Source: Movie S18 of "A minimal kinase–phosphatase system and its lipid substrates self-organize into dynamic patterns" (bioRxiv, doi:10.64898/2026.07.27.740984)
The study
The authors put two purified Legionella pneumophila proteins, the PI 3-kinase MavQ and the PI 3-phosphatase SidP, on artificial membranes containing their lipid substrate phosphatidylinositol (PI), add ATP, and film the membrane. There are no cells.

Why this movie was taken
It is a control with a labelled lipid that neither enzyme modifies. The supported lipid bilayer on glass is 98.9% DOPC, 1% PI and 0.1% TopFluor TMR PC (fluorescent phosphatidylcholine). The solution holds 20 nM MavQ, a quarter of it mEGFP-tagged, and 2 µM unlabelled SidP. ATP was added just before imaging. Left panel: MavQ (orange). Right panel: TMR PC (blue), same field. Brighter means more labelled protein or lipid. Spinning disk confocal, 91 frames, clock printed from 0 to 180 min, about 2 min per frame. Scale bar 50 µm. A companion movie uses the same labels with 5% PI; the file's caption identifies this one as S18.

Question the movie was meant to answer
How are MavQ and the non-substrate lipid PC distributed on the membrane over time after ATP, and is there any relation between the two?

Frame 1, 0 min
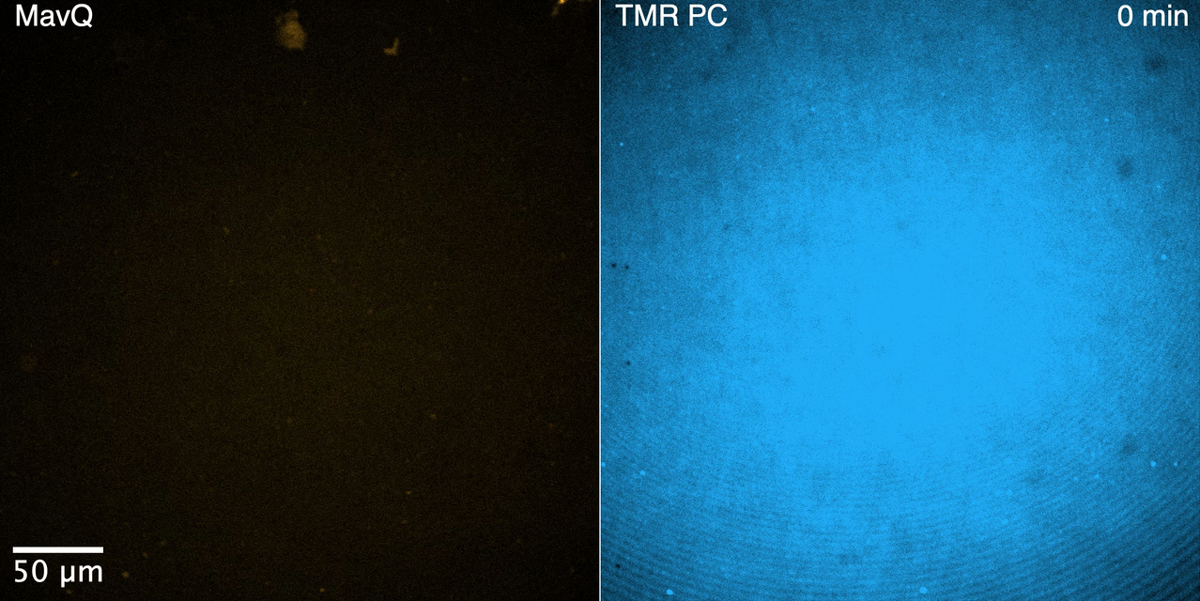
The system is a minimal phosphoinositide cycle rebuilt on a fluid lipid bilayer. MavQ uses ATP to phosphorylate PI at the 3-position, making PI3P, and SidP removes that phosphate and restores PI. In earlier work on these enzymes, MavQ was recruited by its own product, so kinase on the membrane could promote further recruitment while the phosphatase opposes it. Such a loop can produce patches or travelling waves, if the substrate supply and enzyme balance allow. Here PI is only 1% of the lipid and SidP is in 100-fold molar excess over MavQ. TMR PC is a substrate for neither enzyme, so any pattern it showed would have to arise indirectly, for example through crowding by bound protein or membrane deformation.

At 0 min, MavQ has not organised on the bilayer: its signal is faint and almost even, with sparse specks and a few brighter clumps near one edge that are probably aggregates or adsorbed protein. Little MavQ appears to be bound, and presumably little PI3P has built up, though PI3P itself is unlabelled. PC already forms a continuous sheet with a few small dark spots, possibly bilayer defects. Its bright centre follows the illumination and looks saturated, so it is not evidence of lipid enrichment and could hide subtle PC changes there.

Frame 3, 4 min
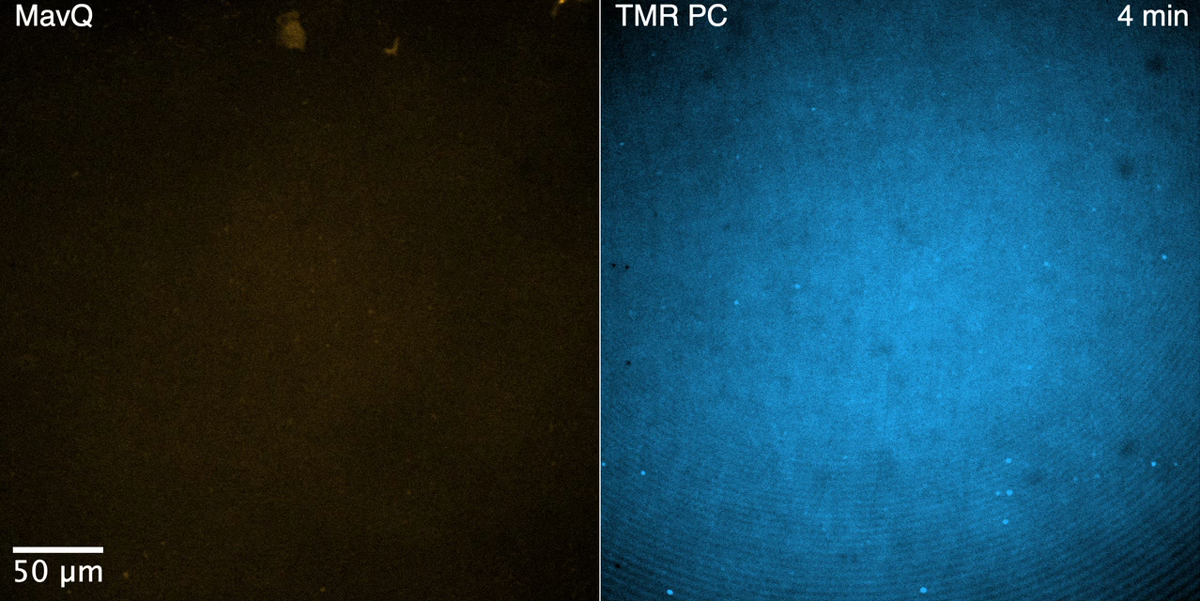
MavQ is probably starting to load onto the bilayer, although its signal is still close to background. At 2 min it is slightly uneven, with faint, soft-edged patches tens of micrometres wide. By 4 min these have given way to a weak, smoother haze, strongest near the centre, where illumination probably contributes. One reading is that MavQ made PI3P sooner in some regions, recruited more of itself there, and then spread or was evened out as the rest of the membrane caught up. With one frame showing the patches, uneven mixing after ATP addition or a brief fluctuation is also possible, and there is no travelling front.

PC dims across the field, mostly by 2 min, and shows no patches matching MavQ's. This broad loss fits bleaching or a focus change better than lipid being displaced by so little protein. A few new bright PC specks are probably vesicles or lipid debris. The centre is no longer obviously saturated, so PC can now be compared with MavQ there.

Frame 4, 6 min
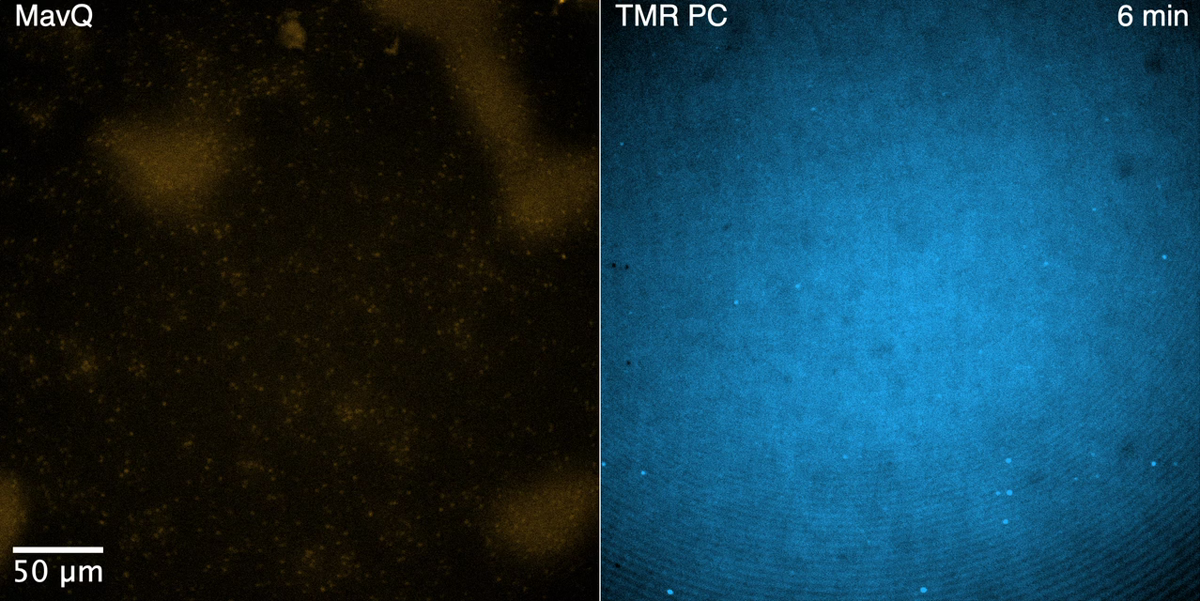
MavQ has broken the near-uniform state and is now strongly concentrated in some regions of the bilayer. Within 2 min it forms soft-edged patches about 50 µm or more across, one drawn out into a long band, while the haze between them falls below its 4 min level. This fits local positive feedback, with PI3P recruiting more MavQ, while SidP probably erases PI3P elsewhere and lets MavQ detach; competition for limited MavQ could add to the contrast. The smooth 4 min haze was therefore not a settled state, and uneven mixing is a less likely explanation for patchiness. Whether the patches travel cannot be told from one frame.

Between patches, MavQ also appears as many small puncta, some grouped. They could be new nuclei of kinase and PI3P, or clusters left after a region was cleared.

PC looks even to the eye, but it may already be about 0.5% dimmer under the MavQ patches than between them, a trace close to the limit of detection and absent at 4 min. Bound protein could be starting to crowd this lipid out. PC has no obvious specks matching the puncta, so those are unlikely to be lipid debris.

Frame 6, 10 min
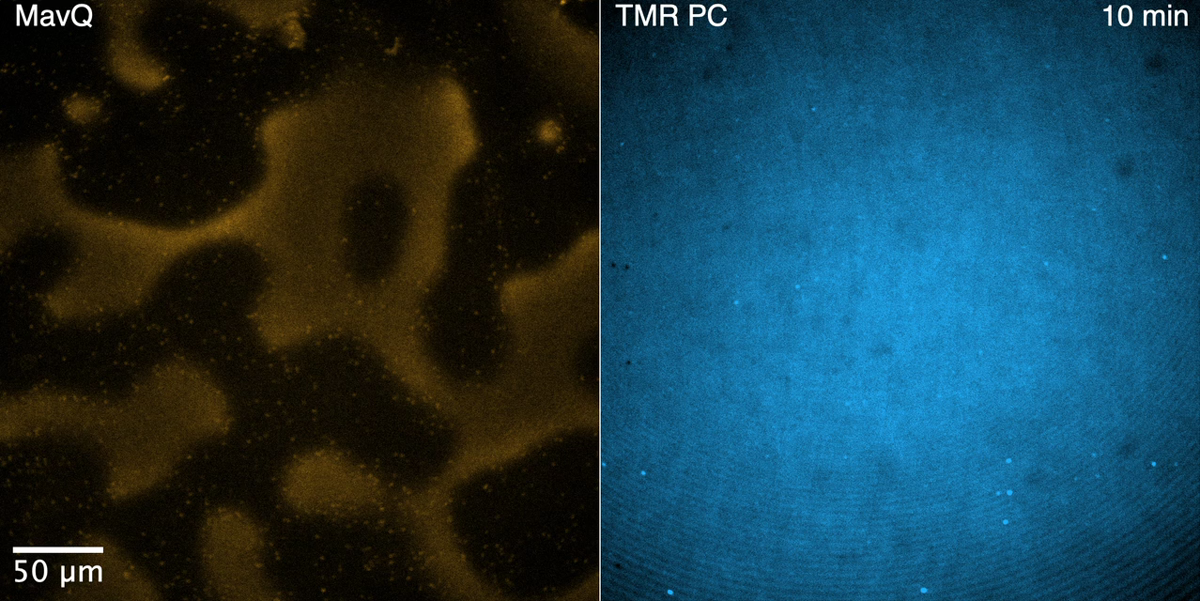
MavQ is both gaining and losing membrane, and the regions that loaded first clear first. By 8 min, dark, sharp-edged holes opened inside the 6 min patches while MavQ spread as a haze across the once-dark areas between them. By 10 min the cleared zones are larger and more numerous, leaving a connected MavQ network. The upper-left hole widened from roughly 70 to over 100 µm, so its edge advanced about 10 µm/min.

This fits PI3P-driven recruitment followed by delayed removal, probably SidP taking over once PI3P has built up or PI has run low. MavQ is brightest along some borders of the holes, as expected of moving reaction fronts, although 2 min sampling could hide faster cycles. Much of the membrane between the patches has filled, emptied and refilled since 4 min, which suggests oscillation.

Puncta lie within newly cleared zones, favouring leftover clusters over new nuclei. PC stays continuous across the holes, so MavQ is leaving an intact bilayer. It does carry a faint negative of the network, about 1% dimmer where MavQ is bound than in the cleared zones. This is too weak to see by eye and fits mild crowding of lipid by the protein.

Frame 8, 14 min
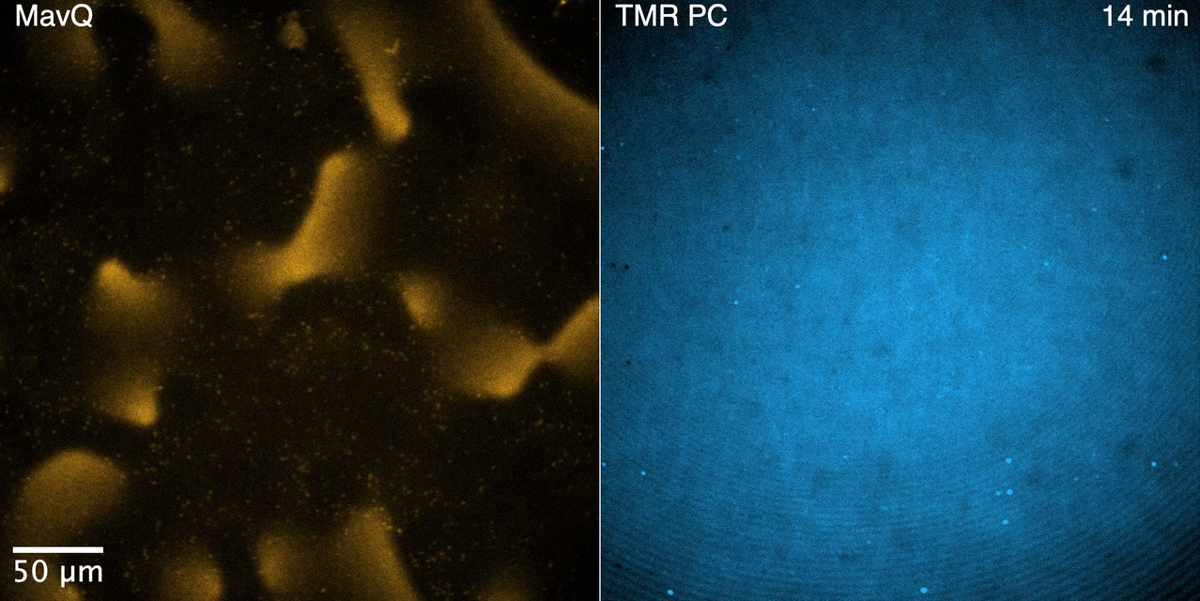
MavQ is breaking into travelling pulses. By 12 min clearing had cut the network into compact bands and islands, brighter than the network had been, perhaps because MavQ released elsewhere rebinds to the remaining PI3P-rich membrane. By 14 min these patches are lopsided, with one bright, sharp edge and a signal that fades gradually on the other side.

In the central band, the sharp edge borders membrane that held MavQ at 10 min, while the soft side extends into the old hole, empty since 10 min; the patches nearby are polarised the same way. The soft side is therefore probably the advancing edge, where PI has been restored and PI3P is starting to recruit MavQ. The sharp side would be the rear, where SidP probably prevails, so the bright hole borders at 10 min were probably trailing edges. Refilling of old holes strengthens the case for repeated cycles, though 2 min gaps make tracking individual patches uncertain.

PC stays a continuous sheet but is a little over 1% dimmer under the compact MavQ patches, slightly more than under the 10 min network. The weak loss of PC therefore moves with MavQ and grows as the protein becomes denser.

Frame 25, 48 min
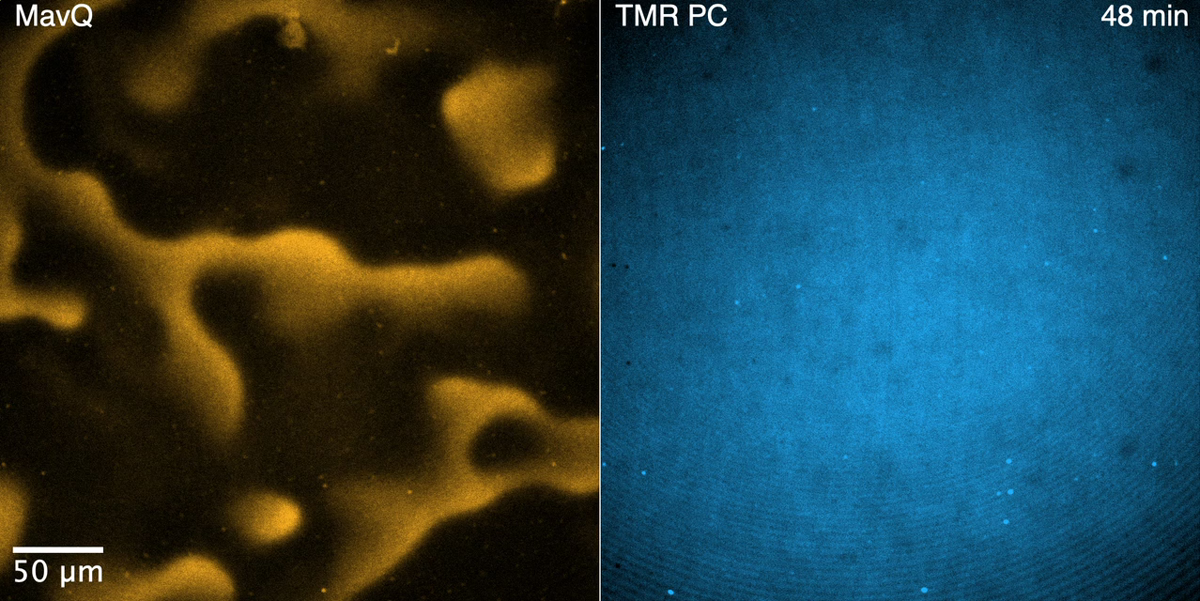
MavQ has settled into sustained travelling waves, so the early pulses were not just a start-up transient. At 48 min it occupies longer, connected bands with cleared membrane between them, and its crests are clearly brighter than at 14 min, so ATP and PI cycling are evidently still sufficient. A central band moved toward its soft side at about 6 µm/min from 40 to 48 min, supporting the earlier reading: MavQ loads gradually at the front and is lost at a sharp rear, probably through SidP.

Waves also break and die. Where two rears converge, a band narrows and splits, while an isolated three-armed patch shrank to a bright spot and vanished by 44 min, probably because clearing outpaced recruitment.

MavQ puncta are now sparse, which suggests early leftovers, though bleaching may contribute. PC is about 2% dimmer under the MavQ bands than in the cleared membrane, a faint negative that travels with the waves. Dense bound MavQ probably displaces a little lipid, and PC returns once the protein leaves. The fixed PC specks are probably stuck debris and say nothing about lipid movement.

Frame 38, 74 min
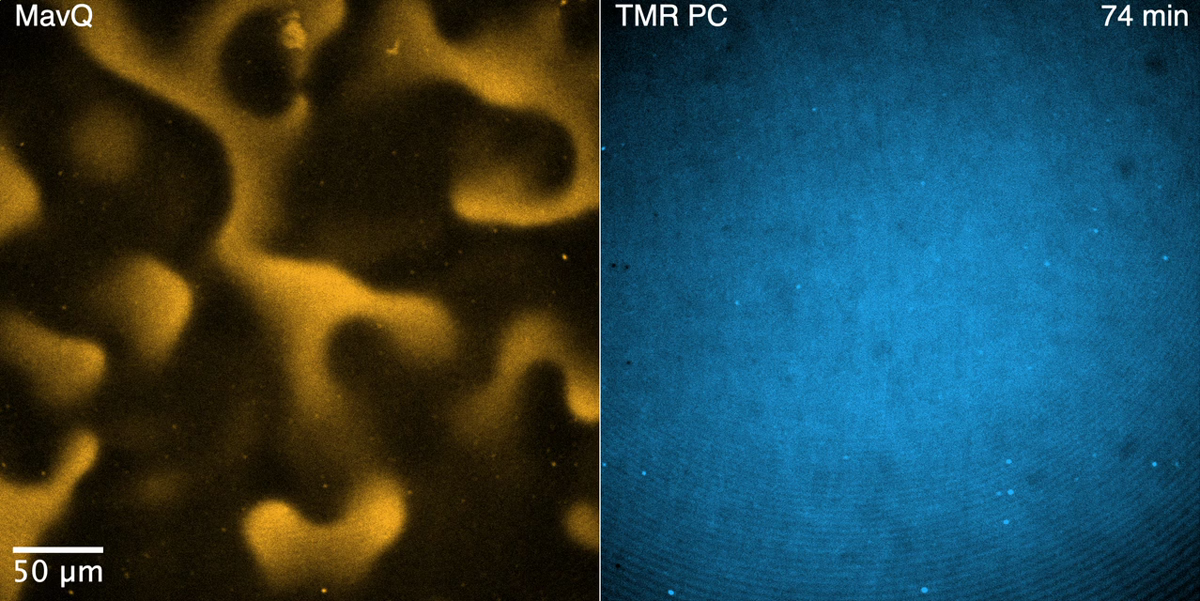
MavQ keeps sending waves across the bilayer at an almost unchanged pace, so the kinase–phosphatase cycle still shows no sign of running down. One band below centre moved steadily toward its soft side from 60 to 74 min at about 6–7 µm/min, close to the earlier speed. Another band followed roughly 130 µm behind, so the membrane there would reload about every 20 min.

Opposing waves cancel. Near the centre right, two soft fronts met and fused by 68 min, then their sharp rears squeezed the shared band to a thin neck that was gone by 72 min. Neither wave passed through, which suggests MavQ cannot rebind at once, probably because freshly cleared membrane is still dominated by SidP. Recovered membrane does reload: by 74 min a faint, isolated MavQ patch has appeared in a cleared area at upper left, perhaps a new initiation.

PC continues to follow MavQ in reverse, nearly 2% dimmer under the bands than between them and with no broken areas. Its depletion is still tied to where MavQ is now, not to where earlier waves passed, so the lipid recovers within about a frame or two.

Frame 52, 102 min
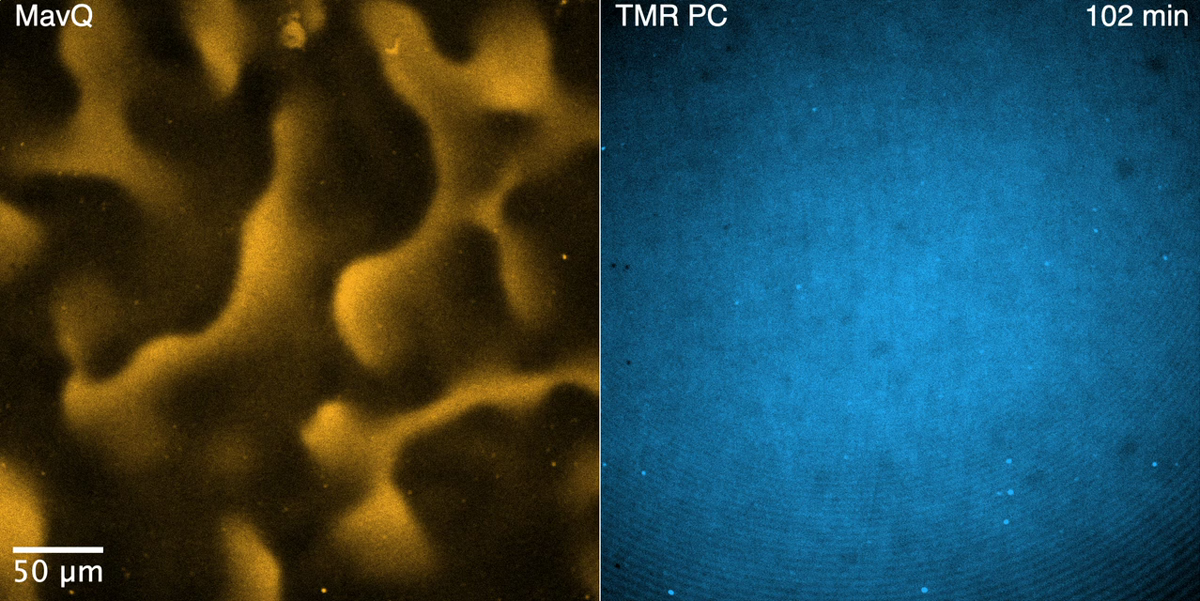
MavQ is still sending full-strength waves, with no sign at 102 min that ATP or PI cycling is failing, although the cleared gaps now hold more residual MavQ than at 48 min. From 88 to 102 min, a long band from the left advanced toward its soft side at about 6 µm/min, matching earlier speeds. It trailed another band by only 60–70 µm, implying reloading there in roughly 10–12 min, so the earlier 20 min estimate was local, not a fixed period.

Collisions again destroy waves. Two soft MavQ fronts below centre enclosed a clear pocket by 98 min and filled it by 100; converging rears had squeezed the merged band to a strand by 102. Nearby, a neck snapped, giving the upper band a free end. In other excitable systems such ends can curl into spirals; that is not yet visible here. Local clearing by SidP probably outpaced MavQ recruitment at the neck.

PC remains about 1.5% dimmer under the bands, so each MavQ wave still carries a shallow dip in this bystander lipid.

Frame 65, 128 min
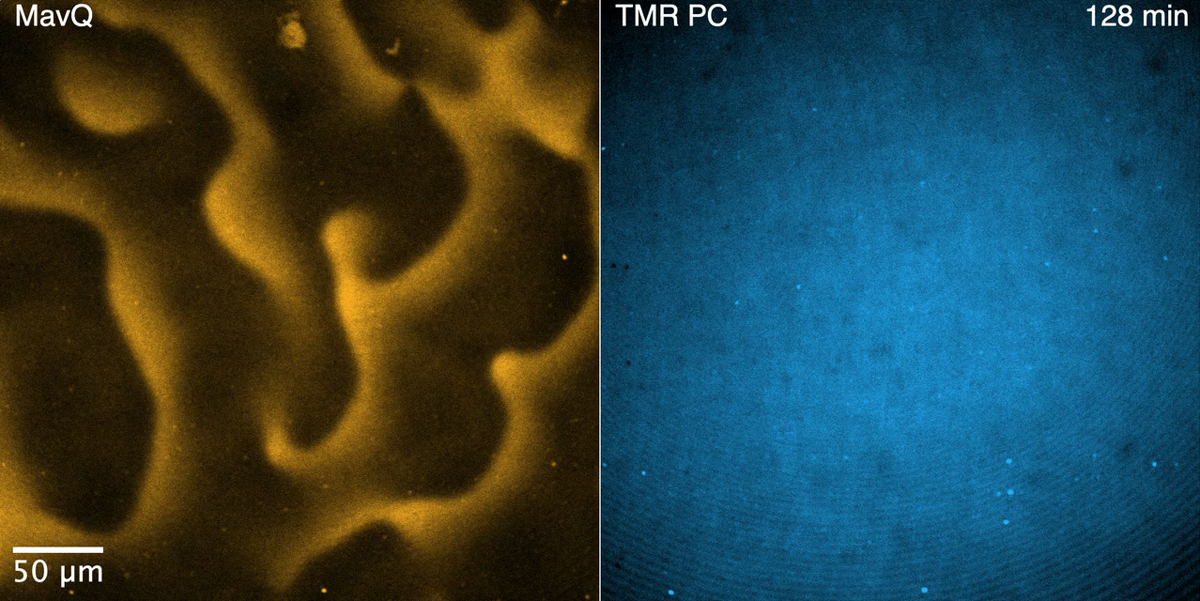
MavQ's broken wave ends are now growing and bending, the curling that was not yet visible at 102 min. From 118 to 128 min, the central band drifted toward its soft side while its lower end lengthened, lagged and hooked back around the cleared membrane behind it. Its upper arm also extended rearward. Membrane behind the band has probably recovered enough PI for PI3P to recruit MavQ again there, so a front can turn around the tip. This could be an early spiral, but no full rotation is visible.

Travel itself has not changed: a kink in the next band moved about 7 µm/min from 114 to 128 min. MavQ crests are only slightly dimmer than at 102 min and several now form long arcs, though the number of separate pieces has hardly changed, so ATP and PI turnover still suffice. The gaps keep filling slowly with residual MavQ. Small patches still die: one at upper centre shrank and vanished from 124 to 128 min.

PC is still about 1.5% dimmer where MavQ is dense, so the lipid dip persists under curved and hooked waves as under straight ones.

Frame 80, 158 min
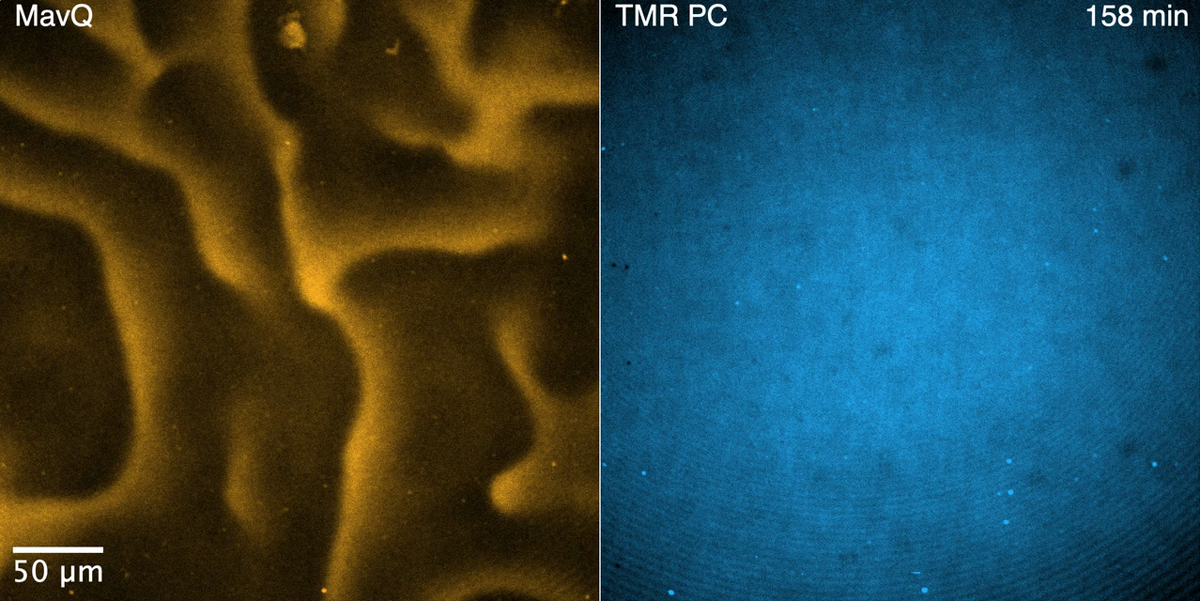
MavQ still travels at its established pace: from 144 to 158 min a long band crossed the centre toward its soft side at about 6–7 µm/min. Crests are only slightly dimmer than at 128 min, so ATP and PI cycling still suffice over two and a half hours in.

The 128 min hook did not become a spiral: by 130–132 min its tip had gone and its lower limb had fused with the band ahead. Recovered membrane fires again. A faint MavQ patch behind the long band at 152 min became a short polarised pulse by 158, about 60 µm behind, fitting the earlier 10–12 min reload. It appears isolated, so it is probably a new initiation, though a weak remnant could have seeded it.

Collisions also reshape waves: the long band merged with an upward-moving transverse band, leaving a bright junction, while the strand above thinned and largely vanished by 156 min. To the right, a cleared hole inside a MavQ patch widened from 146 to 150 min, probably as SidP erased PI3P there. At upper right, a hub where several bands meet has stayed loaded since before 128 min.

PC again dips by about 1.5% under the bands, with the sheet intact.

